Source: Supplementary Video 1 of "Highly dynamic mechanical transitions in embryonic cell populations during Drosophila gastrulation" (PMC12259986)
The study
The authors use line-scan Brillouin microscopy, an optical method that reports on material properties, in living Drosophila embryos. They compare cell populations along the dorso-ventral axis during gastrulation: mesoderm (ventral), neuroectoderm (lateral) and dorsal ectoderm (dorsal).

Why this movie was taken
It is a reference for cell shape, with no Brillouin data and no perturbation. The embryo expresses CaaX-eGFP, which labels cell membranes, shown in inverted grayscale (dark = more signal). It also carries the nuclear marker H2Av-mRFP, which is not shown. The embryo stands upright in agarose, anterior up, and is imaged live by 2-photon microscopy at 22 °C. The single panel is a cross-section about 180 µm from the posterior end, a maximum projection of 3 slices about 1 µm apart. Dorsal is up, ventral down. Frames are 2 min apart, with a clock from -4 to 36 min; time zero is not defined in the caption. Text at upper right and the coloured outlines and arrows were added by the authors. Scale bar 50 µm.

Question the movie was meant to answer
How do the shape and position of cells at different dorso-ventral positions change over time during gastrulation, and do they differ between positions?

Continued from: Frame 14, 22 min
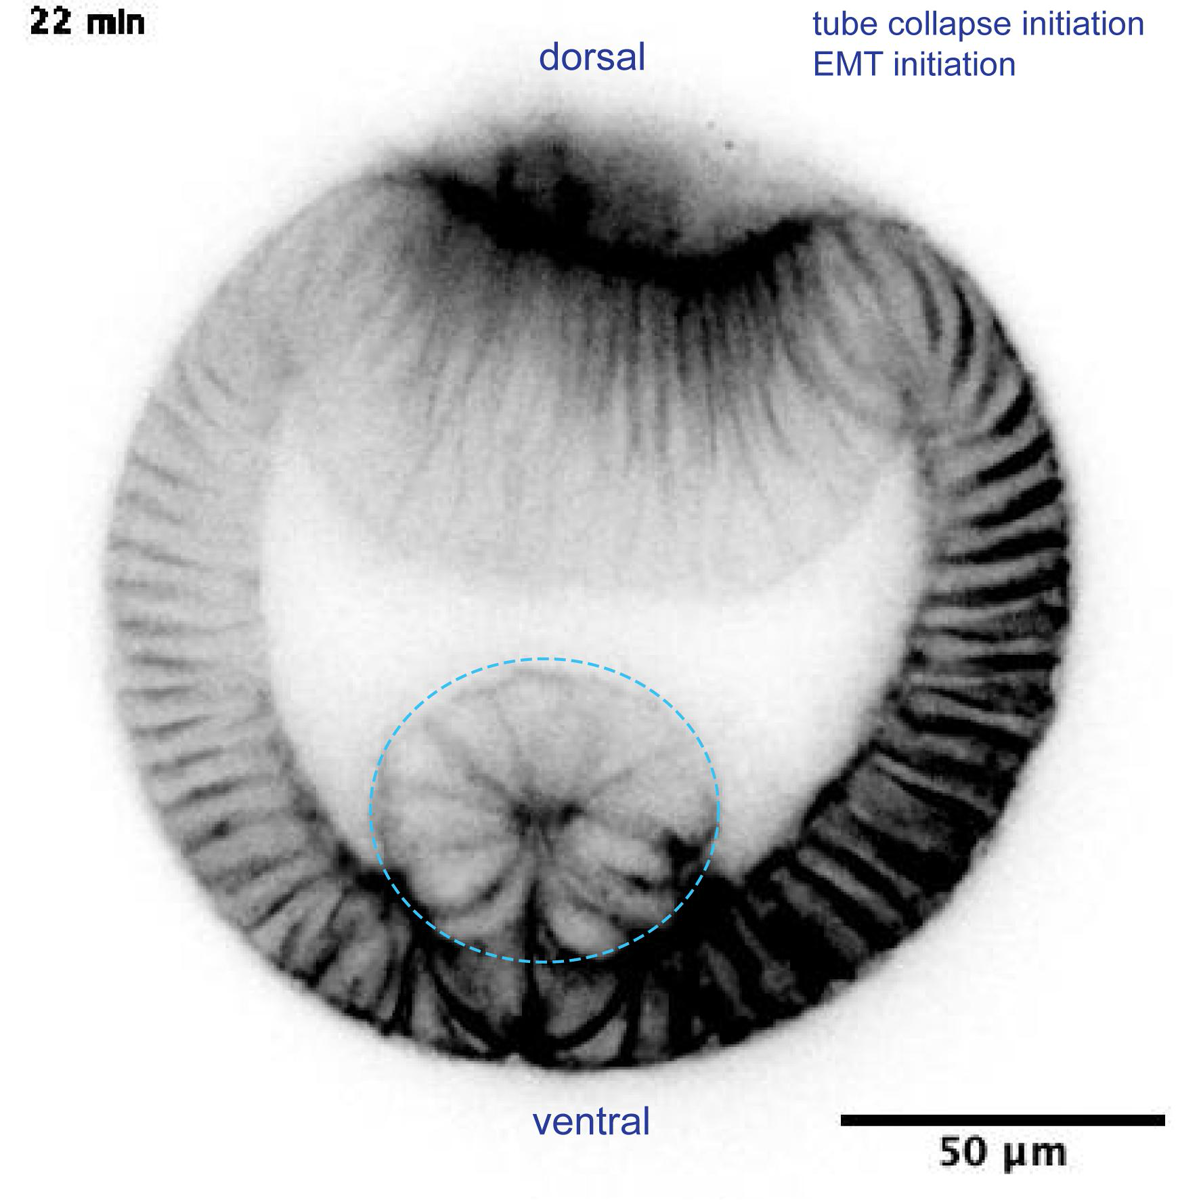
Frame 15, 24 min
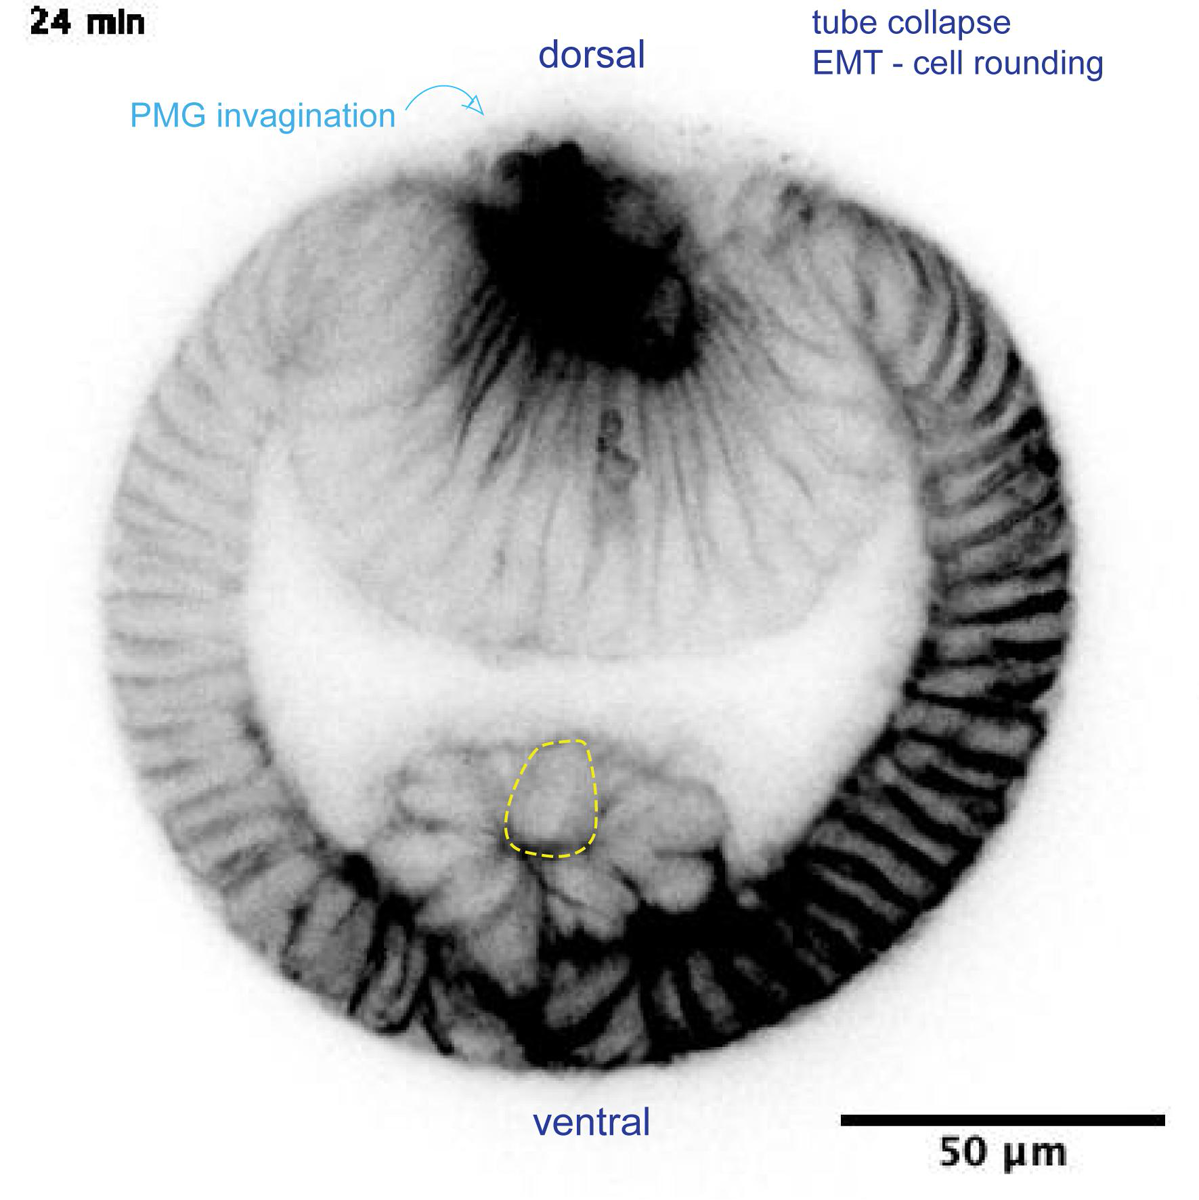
The mesoderm is losing its tubular architecture: its wedge-shaped cells shorten and round up as they begin EMT. The basal dome drops about 10 µm in 2 min while the mass stays roughly 53 µm wide, and its smooth outline becomes lobed as each cell bulges. The outlined cell is about 18 × 14 µm and now broad toward the former apical focus, which has lost its star-like convergence, supporting apical relaxation. Snail's repression of E-cadherin is probably underneath, alongside the FGF signalling that collapse requires; neither is labelled. The cells remain clustered, so this is rounding, not spreading.

The posterior midgut, as the authors now label it, invaginates quickly. Its apical pocket narrows from about 63 to 35 µm and deepens by 15 µm, with cells fanning around it; rounded outlines inside are probably pole cells. Its membranes are now sharp over 40-45 µm, which favours genuinely tall cells over oblique cuts. Its base advances about as far as the mesoderm sinks, so the yolk gap stays near 12 µm; whether one pushes the other is unclear.

Lateral neuroectoderm is still thinning, to about 22-23 µm, while ventral midline cells lose their neat arches.

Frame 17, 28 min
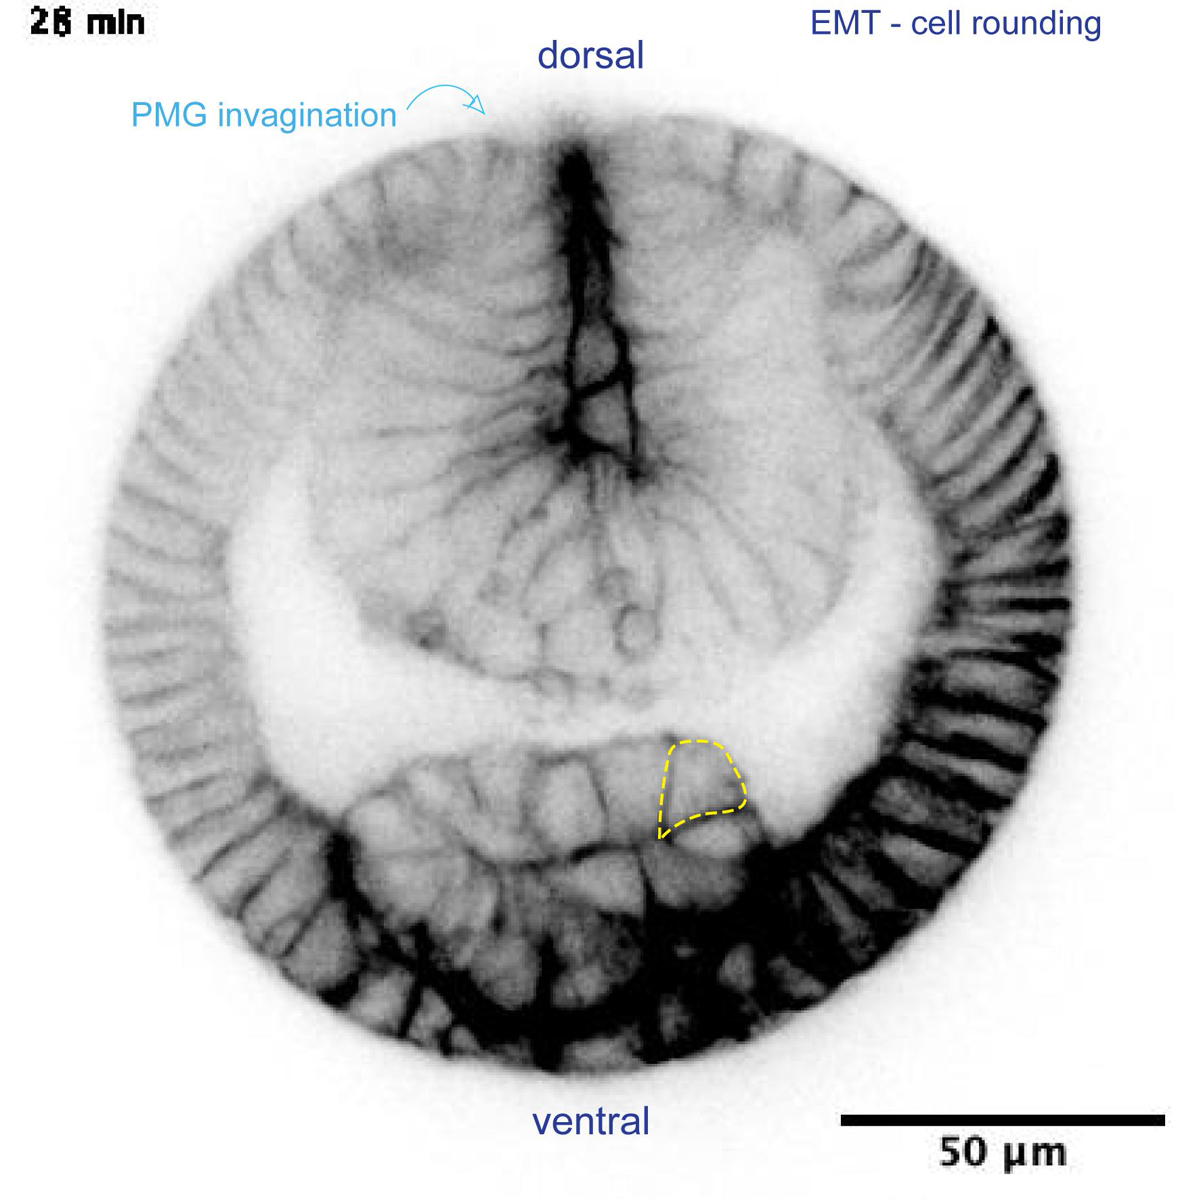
The posterior midgut closes from a cup into a deep pocket while the mesoderm loosens and spreads. The pocket narrows and deepens mostly by 26 min, from about 35 to nearly 50 µm. By 28 min its walls almost meet, and two polygonal outlines, probably pole cells, are enclosed. Its floor advances more than its basal surface, so medial cells shorten from roughly 44 to 35 µm. This resembles mesodermal folding, though forward tissue movement also changes which part is sectioned. The small basal circles may be blebs.

The mesoderm broadens from about 53 to 66 µm along the ectoderm, its wedge cells now polygonal (the latest outlined cell is about 14 × 15 µm). A flattened internal boundary may be the remnant apical seam. Junction loss probably permits this rearrangement; individual migration is not evident.

The mesoderm's upper surface holds while the yolk gap narrows to about 6-7 µm, weakening the matched movement noted at 24 min. Lateral neuroectoderm stays columnar at about 20 µm, whereas ectoderm beneath the mesoderm appears low and irregular.

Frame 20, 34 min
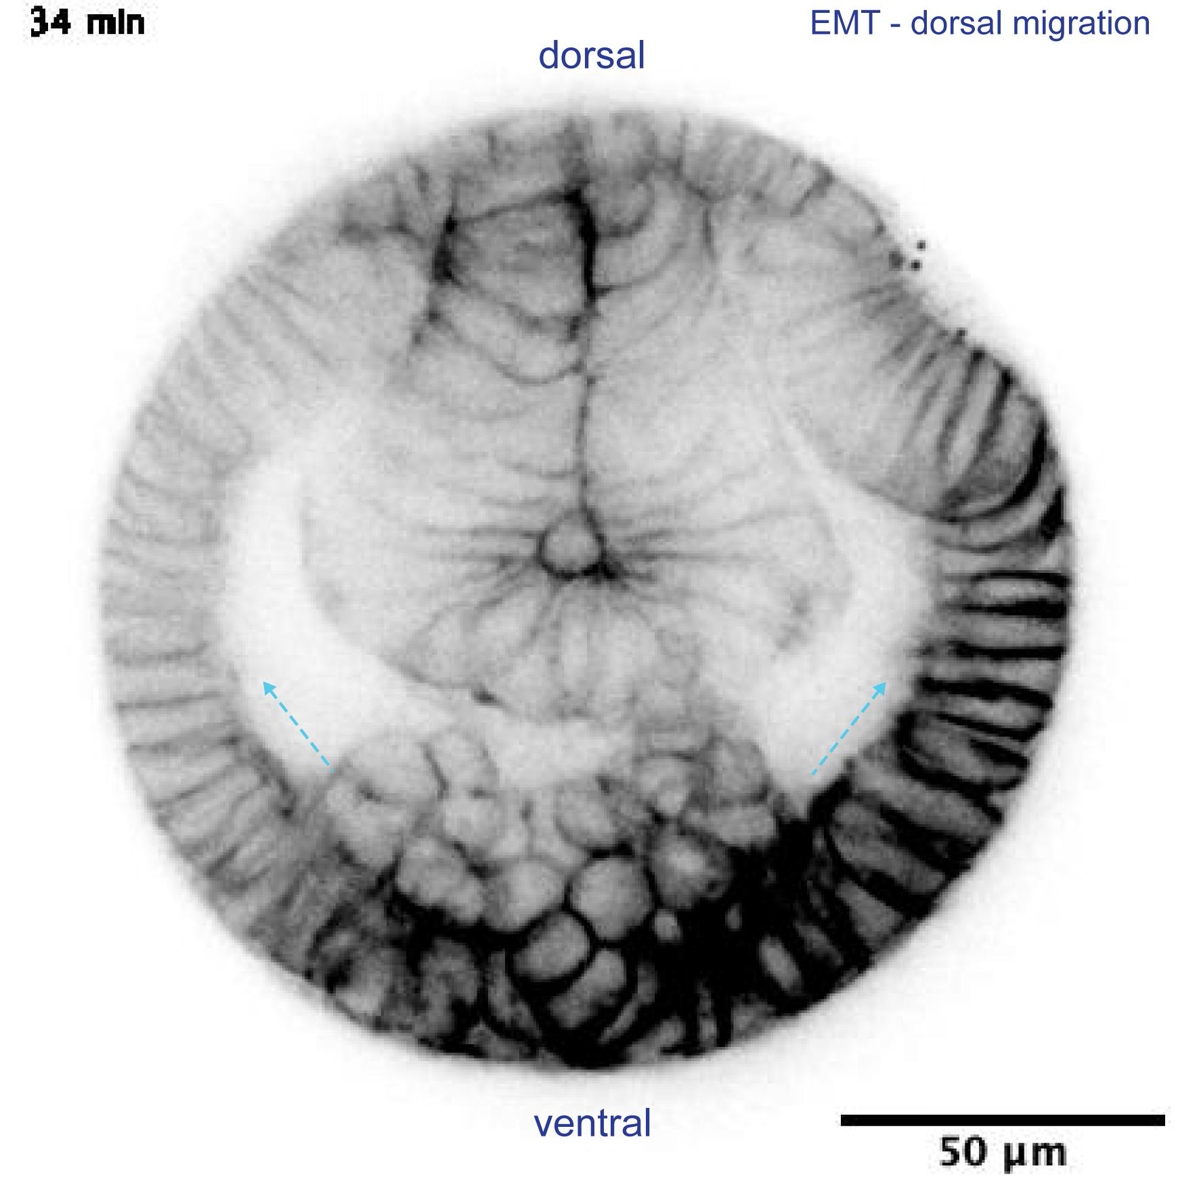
The mesoderm now changes from a rosette remnant into a mound of separate rounded cells, as expected once EMT dissolves epithelial junctions. Its flat-sided cells become round by 30 min (outlined cell about 13 µm), and by 34 min many profiles are only 10-12 µm, some paired. Mitotic rounding and division probably contribute, since mesoderm divides soon after invagination, but the nuclear marker is not shown. The mound splits into two shoulders around a midline dip, widening only slightly to about 70 µm. The authors mark dorsal migration from 32 min; its leading edges have so far advanced only a few micrometres along the ectoderm.

The posterior midgut pocket zips into a seam ending in a 9-10 µm round profile, either lumen or an enclosed pole cell, and its floor cells shorten to about 22 µm. It now nearly touches one mesodermal shoulder. Epithelium covers the seam dorsally, probably because germband extension has carried the opening past this plane.

Lateral neuroectoderm stays columnar at about 18-22 µm, differing between flanks. A dorsolateral patch on one flank begins to indent at 32 min (about 3 µm) and reaches 6 µm by 34 min, bulging inward, perhaps a compressive fold; the other flank keeps its contour.

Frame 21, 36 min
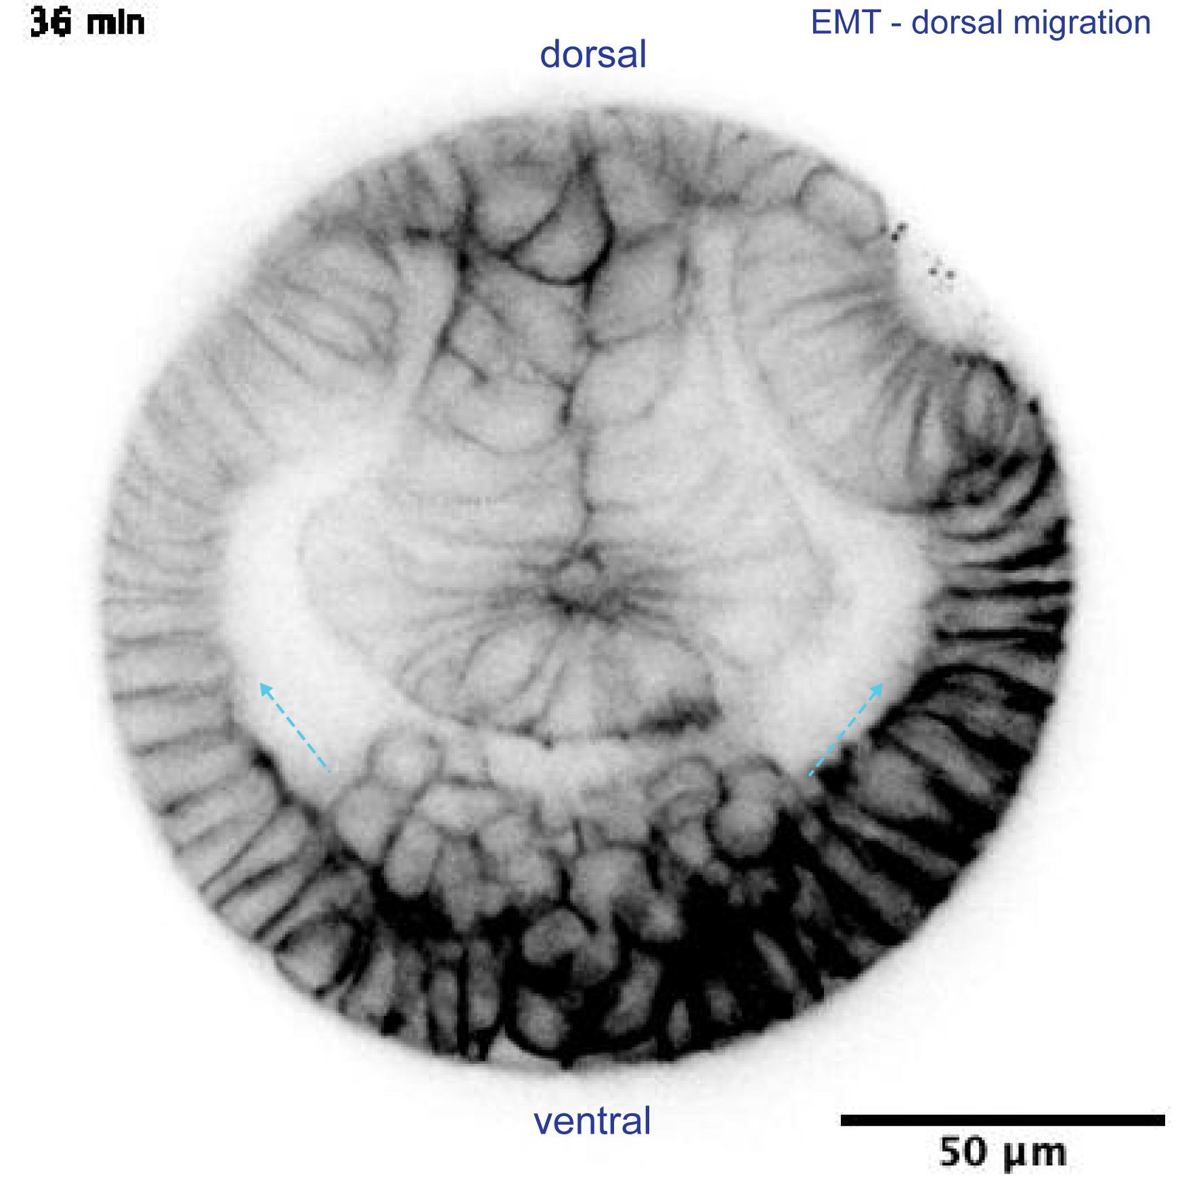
The mesoderm keeps dissociating but has not yet spread: although the authors mark dorsal migration, the mound stays about 70 µm wide and its leading edges hardly advance. Its round cells rearrange instead, some lying in tight pairs or protruding into the yolk gap, consistent with EMT and probably division, which cannot be confirmed without the nuclear marker.

The posterior midgut sinks further. Its central profile shrinks from about 10 to 6-7 µm and lies 5 µm deeper, while its floor flattens, so its cells shorten slightly to about 20 µm. Large rounded cells, probably pole cells, now interrupt the straight seam above. Yolk again separates the floor from the mesodermal shoulder, so their near contact at 34 min was not lasting.

Neuroectoderm remains columnar laterally (about 19-22 µm), with upright cells now clearer ventrally; a few rounded ectodermal cells may be entering mitosis. The dorsolateral indentation on one flank widens and deepens from about 6 to 9 µm, supporting a real fold, cause unknown.

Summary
The blastoderm turns one epithelial shell into layered tissues as differently fated cells deform around a shared yolk. Cellularisation finishes first: from -4 to 8 min cells lengthen everywhere, with mesoderm tallest at the start (27 µm, against 16 µm dorsally). Mesoderm then constricts apically (4-8 min), folds (10-14 min) and shortens from about 38 to 27 µm as its tube closes (14-18 min), probably driven by actomyosin, unlabelled here. Neuroectoderm follows ventrally and stays columnar, closing beneath the tube by 22 min; it thins to about 24-25 µm by then and 20-21 µm by 28 min. Dorsolateral cells shorten and widen at 14-18 min. The mesodermal tube collapses mainly at 22-24 min. Its wedge cells become polygonal and round by 24-30 min, consistent with Snail-driven EMT, and form a loose mound about 70 µm wide by 36 min. At the dorsal midline, cells stay straight until 16 min and then tilt. Probable posterior midgut enters the section by 22 min, presumably carried with germband extension, invaginates, and closes to a seam by 34 min around what are probably pole cells.

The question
Yes, shape and position change differently along the dorso-ventral axis. Mesoderm lengthens, wedges, internalises, shortens and rounds (8, 14, 18, 28 and 36 min). Neuroectoderm moves ventrally and thins but remains columnar, with cell spacing nearly constant until 16 min. Dorsal cells lengthen to about 30 µm by 8 min; the dorsolateral ones then shorten to about 23 µm and widen from roughly 5.5 to 6-7 µm by 18 min. This fits earlier work in which lateral cells move as a stiff cohort while dorsal cells stretch (PMC4846315), and the study's own dorsal views, where dorsal cells later flatten. The movie answers clearly for mesoderm and, up to about 22 min, for neuroectoderm. The dorsal answer is partial: tilted cells and then midgut replace the dorsal midline population in this plane. Dorsal mesoderm migration is marked but barely visible by 36 min. One embryo and one section cannot show variability or cause.

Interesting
Midgut and mesoderm fold alike but end differently. Midgut floor cells shorten from about 44 µm (24 min) to 20 µm (36 min) as the pocket deepens, yet keep an apical focus, whereas mesoderm loses its focus by 24 min. Perhaps shared shortening mechanics meet different junction control. Confidence is moderate, because tissue moves through the plane. Test with 3D tracking, E-cadherin and myosin imaging, and timed Snail loss.

A dorsolateral fold opens on one flank from 32 min and is about 9 µm deep by 36 min. It could reflect compression by the extending germband and midgut, or a bilateral fold cut obliquely. The fold is clear, as is its absence on the other flank in this plane; its cause is uncertain. Test with whole-embryo light-sheet imaging, then block germband extension or midgut invagination.

Small round profiles sit basally in the midgut at 26-28 min. They could be blebs under pressure, cell fragments or oblique cuts through cell ends. Confidence is low. Test with fast 3D imaging of membrane and F-actin, and acute myosin inhibition.

